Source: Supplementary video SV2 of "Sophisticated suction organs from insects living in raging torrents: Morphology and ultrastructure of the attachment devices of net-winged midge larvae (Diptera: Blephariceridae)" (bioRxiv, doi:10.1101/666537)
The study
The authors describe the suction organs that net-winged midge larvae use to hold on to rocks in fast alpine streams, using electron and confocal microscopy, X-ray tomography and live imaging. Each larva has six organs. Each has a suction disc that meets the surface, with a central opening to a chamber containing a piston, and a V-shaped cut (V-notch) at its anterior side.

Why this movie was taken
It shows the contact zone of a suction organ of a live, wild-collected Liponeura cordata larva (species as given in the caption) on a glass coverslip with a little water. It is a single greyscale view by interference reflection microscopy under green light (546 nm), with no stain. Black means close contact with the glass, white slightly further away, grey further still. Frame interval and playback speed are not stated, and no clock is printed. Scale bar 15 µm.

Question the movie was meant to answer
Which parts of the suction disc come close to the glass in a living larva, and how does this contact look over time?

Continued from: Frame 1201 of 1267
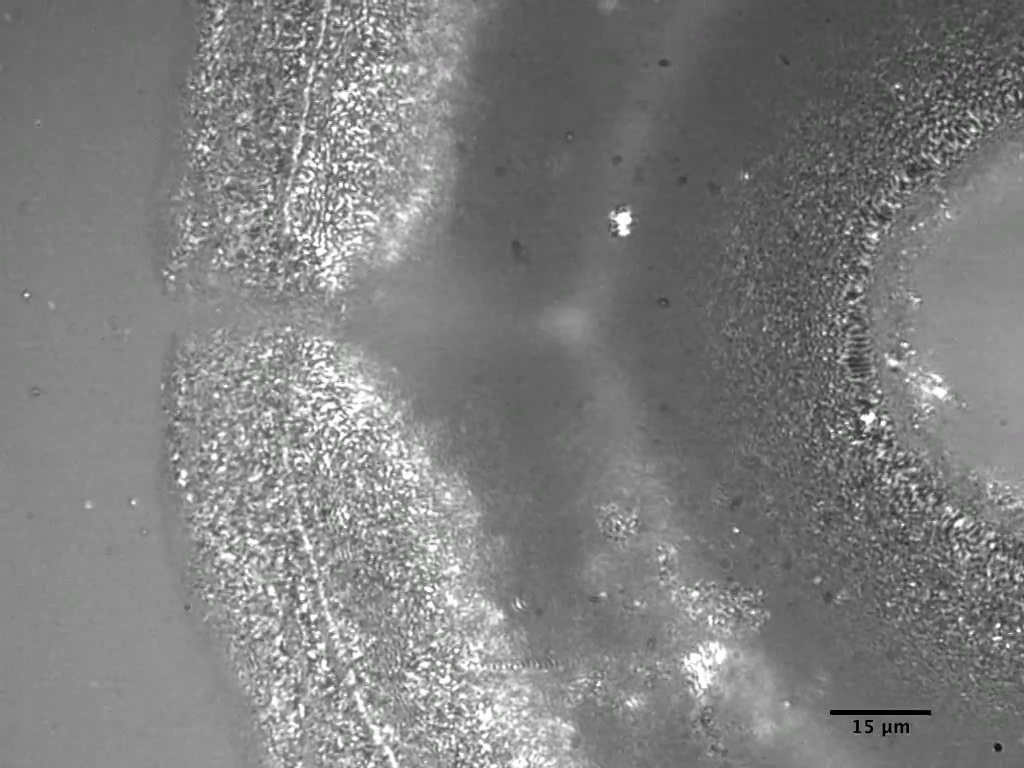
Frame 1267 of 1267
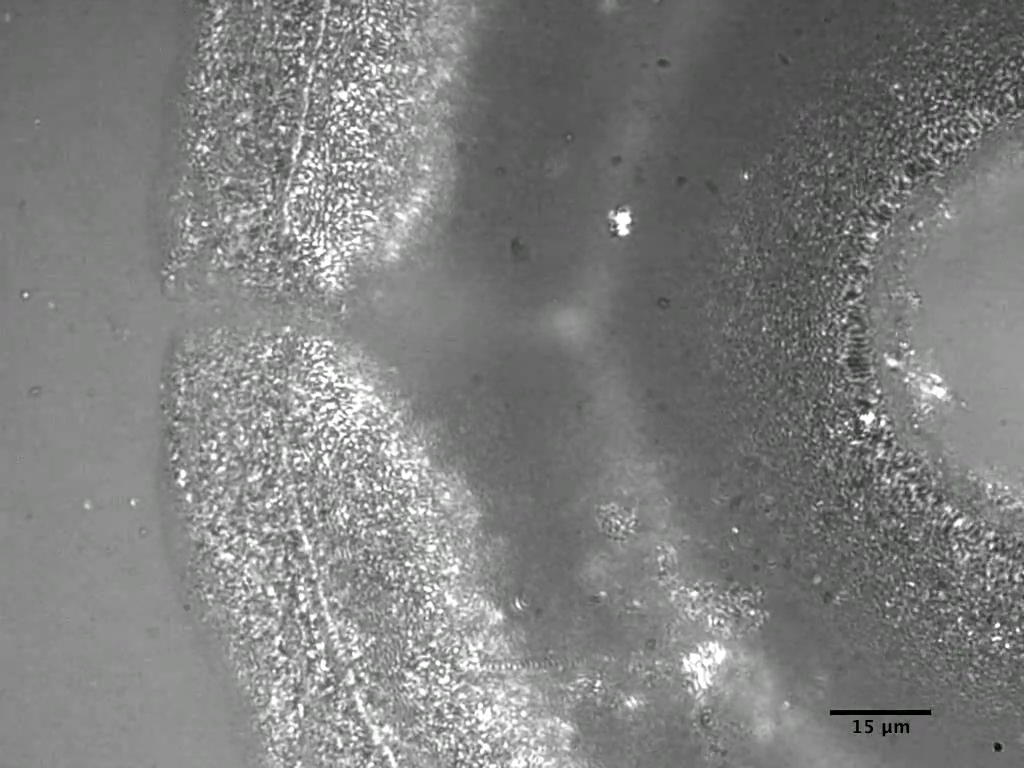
The organ ends the movie holding still: over these last frames neither the disc nor the specks on bare glass move noticeably, the notch stays about 6 µm wide, and the contact mosaic keeps its pattern. With no stage movement to confuse matters, any slow creep, rim lifting or piston stroke should be easiest to see here, and none is visible. The debris just inside the opening and on the fold also stays put, so no flow is seen carrying it, although stuck particles would not reveal a slow leak.

The radial bars on the notch side of the opening stay sharp while nothing moves, which rules out motion blur and favours real spines or ridges, though fringes between close-set structures remain possible.

Many contact points in the outer margin and at the opening's border also match those seen before the first refocusing, and the notch lips have not shifted relative to each other or to the glass. Across the movie, then, close contact is scattered through the outer margin, including the fringe outside the probable sealing rim, and through an inner ring, with the cuticle raised between them. That contact is static, but whether muscle-driven suction or passive adhesion maintains it cannot be read from contact alone.

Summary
A net-winged midge larva is thought to hold on by raising a piston above a flexible disc whose margin resists inflow. The movie gives no clock, so times are frame numbers. The disc is already seated at frame 1, with fine dark contact points scattered through a margin about 40 µm wide. A bright line along the margin is probably the sealing rim, with the fringe layer outside it. By frame 160 the V-notch is in view, about 5 to 6 µm wide. Over frames 160–478 the contact points fade and return, probably through refocusing, because structures sharpen in sequence and the same pattern comes back. Radial ribs appear above the contact layer. Views to frame 817 take in the inner contact ring, a raised fold about 45 to 50 µm from the opening on all filmed sides, and the far margin; frames 889–1084 cover the other flank, where a focus sweep before 1048 shows the margin's inner fringe standing clear of the glass. The view returns to the notch by 1126, revisits the first stretch of margin near 1156 and is still from about 1201 to 1267. Disc and glass specks move together where both are visible, favouring stage movement. No slip, notch opening or piston stroke is visible, although notch opening and changes at the opening and ring are plain in other organs filmed for the same study.

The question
The movie largely answers it for this one quiet attachment. The darkest, sharpest points, marking close contact, lie in the outer margin (frames 1 and 1048) and in a ring around the central opening, including dark radial bars on its notch side (1267). Microtrichia tips probably make many of them. Part of the marginal contact lies in the fringe, which in a relative is outside the seal (PMC8565926). The margin's inner fringe, the fold zone and the notch gap show little contact (478, 1048, 1267). The contact is stable: where views overlap, many individual points in the margin and ring return to the same places between frames 1 and 1156 and between 145 and 1267, and the disc's position on the glass changes by no more than about 0.3 µm. Contact could not be followed during refocusing or outside the field, and it cannot reveal chamber pressure or distinguish active suction from passive adhesion.

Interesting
First, the inner contact ring is unbroken where it faces the notch (frames 502, 1267), but narrower there than on the far side. It could be a second barrier to inflow or a support against collapse. Its continuity is fairly certain, its function a guess. In Blepharicera, ink enters through the notch only as the sucker is about to detach (PMC7286893), so tracer beads with chamber pressure measured during release could show whether the ring delays inflow.

Second, the bright line hooks inward at one notch lip (1126, 1267), and faint points lie between the lips (478, 1192). The sealing rim may therefore turn into the notch and a cuticle bridge may partly close the gap, even though it shows little contact. I am moderately unsure. Confocal stacks of live notches, followed by electron microscopy of the same organs, could show whether a bridge exists and moves during release.

Third, slender banded hairs cross the margin's inner edge at several places around the disc (frames 1, 817, 889, 1192), and similar rods recur in another organ from the study. They could be sensory hairs like the six sensilla placed symmetrically about the notch in Blepharicera (PMC7286893), letting the larva feel the surface. That they belong to the disc is probable, a sensory role speculative. Electron microscopy for sockets and nerve endings, and recording as the disc is pressed or lifted, could test it.

